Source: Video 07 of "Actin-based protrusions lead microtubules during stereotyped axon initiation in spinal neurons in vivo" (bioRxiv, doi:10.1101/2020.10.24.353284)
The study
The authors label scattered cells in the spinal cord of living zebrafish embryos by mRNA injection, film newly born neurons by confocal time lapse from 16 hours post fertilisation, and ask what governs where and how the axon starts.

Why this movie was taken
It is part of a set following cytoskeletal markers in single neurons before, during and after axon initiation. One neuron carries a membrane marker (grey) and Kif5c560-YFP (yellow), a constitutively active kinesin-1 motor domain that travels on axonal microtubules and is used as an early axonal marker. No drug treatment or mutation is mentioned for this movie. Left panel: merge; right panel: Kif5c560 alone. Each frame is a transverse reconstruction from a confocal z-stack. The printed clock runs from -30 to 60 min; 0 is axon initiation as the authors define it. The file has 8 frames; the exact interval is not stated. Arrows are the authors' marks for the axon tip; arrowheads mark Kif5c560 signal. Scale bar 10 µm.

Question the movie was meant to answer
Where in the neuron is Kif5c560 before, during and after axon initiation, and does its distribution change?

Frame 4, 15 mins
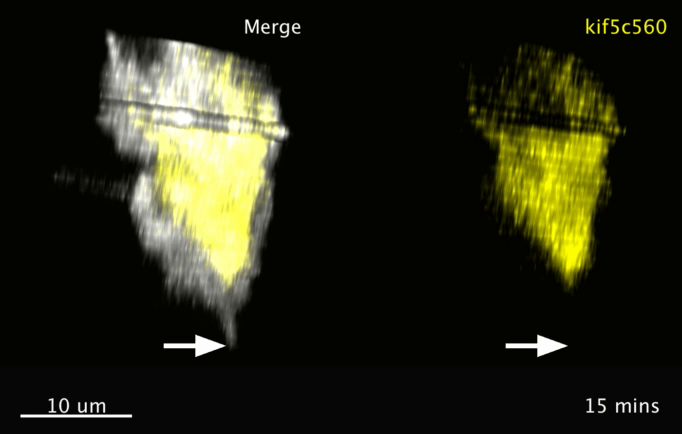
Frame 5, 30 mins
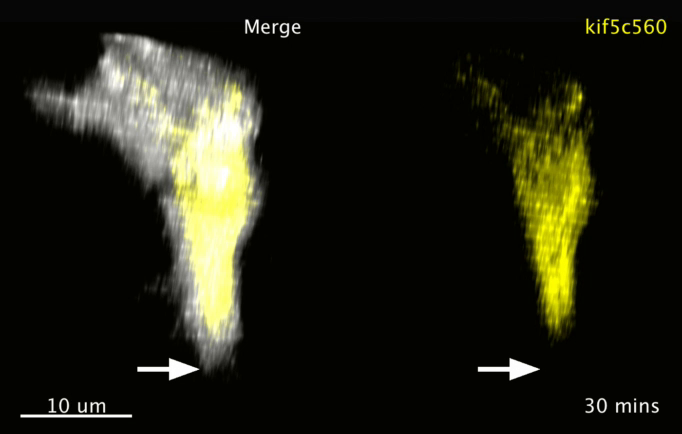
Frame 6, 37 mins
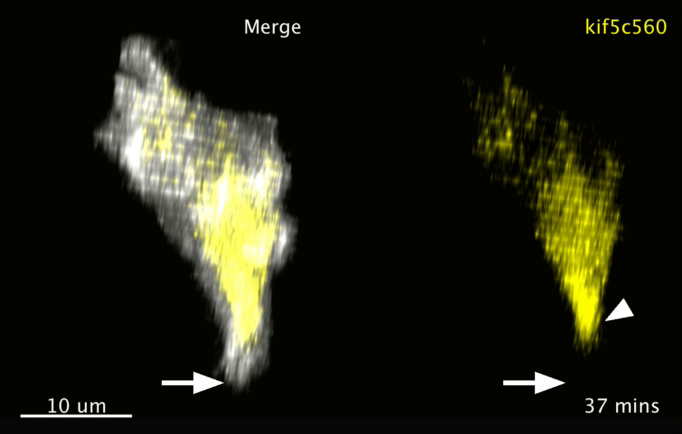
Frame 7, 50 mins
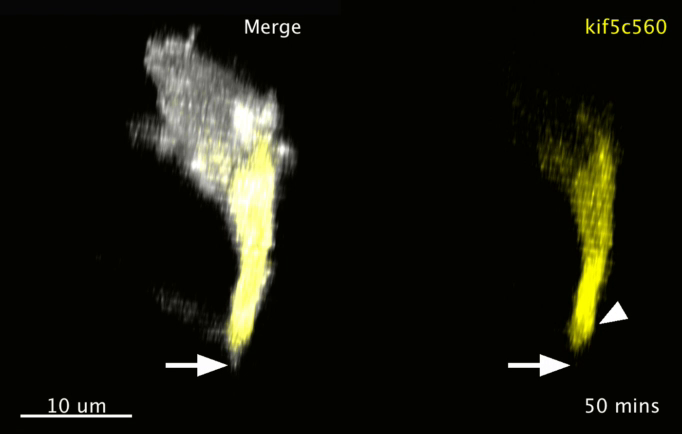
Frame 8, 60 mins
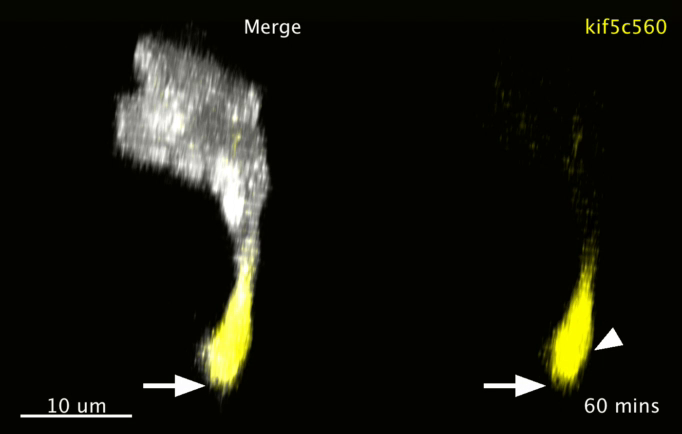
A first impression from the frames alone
Kif5c560 clears the soma and axon base in one late, switch-like step, about an hour after the axon appears. Seen: from 0 to 50 min the soma and axon base keep much of the motor. Within the last 10 min they nearly empty and a compact, saturated mass fills the distal axon (my notes estimate 40% to 90% of visible motor in the last 10 µm). The change is much steeper than the slow drift before it. Established: plus-end-directed kinesin-1 accumulates where plus ends collect, and transport is fast enough for this. Inference: such a step could follow a threshold event, such as the shaft narrowing and microtubules becoming uniformly plus-end-out, or a barrier to return at the thin proximal shaft. Slow motor delivery seems a weaker explanation. Shaft narrowing at 50 min comes before the sweep, which suggests an order of events to test.

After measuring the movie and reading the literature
Axon motor marker gathers quickly at the tip
In the one zebrafish spinal neuron filmed long enough, a marker for axon-directed transport drained from the cell body over more than an hour and, between the last two frames 10 minutes apart, left the thinning axon shaft and packed into the axon tip, resembling a compaction already measured in zebrafish retinal neurons.

Limits first: this is 1 cell and 1 interval. The tests a switch needs (minute-scale unsaturated filming, same-cell EB3 comet direction, photoconversion) cannot be run on these files.

Kif5c560 is a kinesin-1 motor that cannot switch off, so it collects where axonal microtubules lead it. The first reader saw it leave the soma and axon base in one late step. Part of that is right.

The displayed share in the last 10 µm was 0.24 at 37 min, 0.41 at 50 and 0.91 at 60. The direction holds for other windows and black points. A black point of 160 alone would mimic the share, but the best linear stretch and gain leaves 39% of the profile difference, erases soma speckle that is present and keeps shaft signal that is absent. Some redistribution is therefore the better reading. Its size is uncertain: 20 hidden grey levels per pixel would make the change 0.33 to 0.59, and a nonlinear rendering was not tested.

The description needs correcting. The upper soma had lost about 90% of its signal before 50 min, so the last interval mainly empties the shaft and axon base. The rise began in the previous interval. Total displayed signal fell 33% in the last interval and 73% overall, while saturated tip pixels doubled, so arrival at the tip cannot be balanced against loss elsewhere. The shaft thins from about 8-12 to 4-5.5 to 2.1-2.4 µm across the same two intervals, so no order of events can be read.

Other cells do not support a shared hour-long wait for soma clearing. Of 12 cells in still panels, judged by eye, the upper soma is near-empty by 20-30 min in 4, still labelled in 5 and intermediate in 3. None is shown past 40 min.

The best-supported cause, inferred and not shown, is continuous plus-end-directed transport into an axon entering growth; kinesin-1 speed (established knowledge) makes 10 min ample. In 2 of 4 triple-labelled cells EB3 stays in the upper soma more than the motor, a hint that emptying is motor-specific.

The paper pictures this cell to 60 min in Fig. 4B and describes gradual restriction and growth-cone enrichment in 10 of 13 cells, without measuring a step. Randlett and colleagues, opened, measured the same marker compacting to the process tip in 7 zebrafish retinal neurons, 10.6 to 6.1 µm, and vanishing elsewhere in the cell. What is left as new is timing in one spinal neuron.

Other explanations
1. Threshold switch (uniform plus-end-out microtubules, or a barrier to return at the thin shaft): about 10%. For: rate rises about fourfold in the last interval. Against or missing: 1 cell, 1 interval; the needed tests (1 min unsaturated filming, EB3 comet direction in the same cell, photoconversion) cannot be run on these files. Narrowing and sweep overlap, so no order can be read.
2. Proximal loss by bleaching or turnover of mRNA-derived protein, with the distal pool retained: about 10% as main cause, probably a contributor. For: displayed total down 73% overall, 33% in the last interval. Against: distal display rises; uniform loss leaves shares unchanged unless a display cut-off acts.
3. Display or rendering (3D opacity, clipping, nonlinear contrast): about 10% as main cause, and likely exaggerates the size. For: saturated tip, cut-off soma, black point 160 mimics the share, hidden offset of 20 lowers 0.91 to 0.59. Against: no single linear stretch reproduces the profile and soma speckle. A nonlinear rendering was not tested; raw data are unavailable.
4. Rotation or outline change: minor. Projected area falls 33,233 to 22,180 px over 37-50 min but barely changes over 50-60 min; the last 10 µm holds 0.14 then 0.13 of cell area.

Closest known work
Nearest: PMC3087191 (Randlett 2011; opened). Same construct, zebrafish retinal ganglion cells in vivo: signal spans the basal process, then compacts to its tip, span 10.6 to 6.1 µm around basal-surface contact (n = 7 cells, p < 0.0001), then stays in the growth cone and 'is not visible in the remainder of the cell'. Same: marker, animal, compaction, emptying elsewhere. Differs: cell type and alignment (basal contact, not axon appearance or thinning). Left as new: only the timing of compaction in one spinal neuron.
PMC9638849 (published version; passages read): enriched after nascent axon formation, n = 10/13; not enriched in axon-like protrusions under nocodazole. No step in the passages read.
PMC9635826 (passages read): kinesin-1 entry gated by microtubule retrograde flow in rat neurons; a possible switch mechanism, not tested here.
PMC13538037 (passages read): truncated KIF5C enriched in extending neurites in culture.
Jacobson 2006: not opened; known through PMC3087191.
PMC4893161: listing only.

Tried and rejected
Unsubtracted totals carried a constant row background, giving 0.71 at 60 min; corrected in a check. Linear stretch and gain simulation reproduces the share but not profile or speckle. Black point and window length varied: direction robust; hidden-offset test weakens the size. Shape change alone rejected. Video 10 shows lifeact confined to the axon with a dim soma already by 0 min, so emptying of the displayed soma is not unique to the motor; different cell, not a matched control. Video 08 EB3 share was stable at 0.12-0.15 in the distal third, different cell and measure. Video 06 opened but not used.

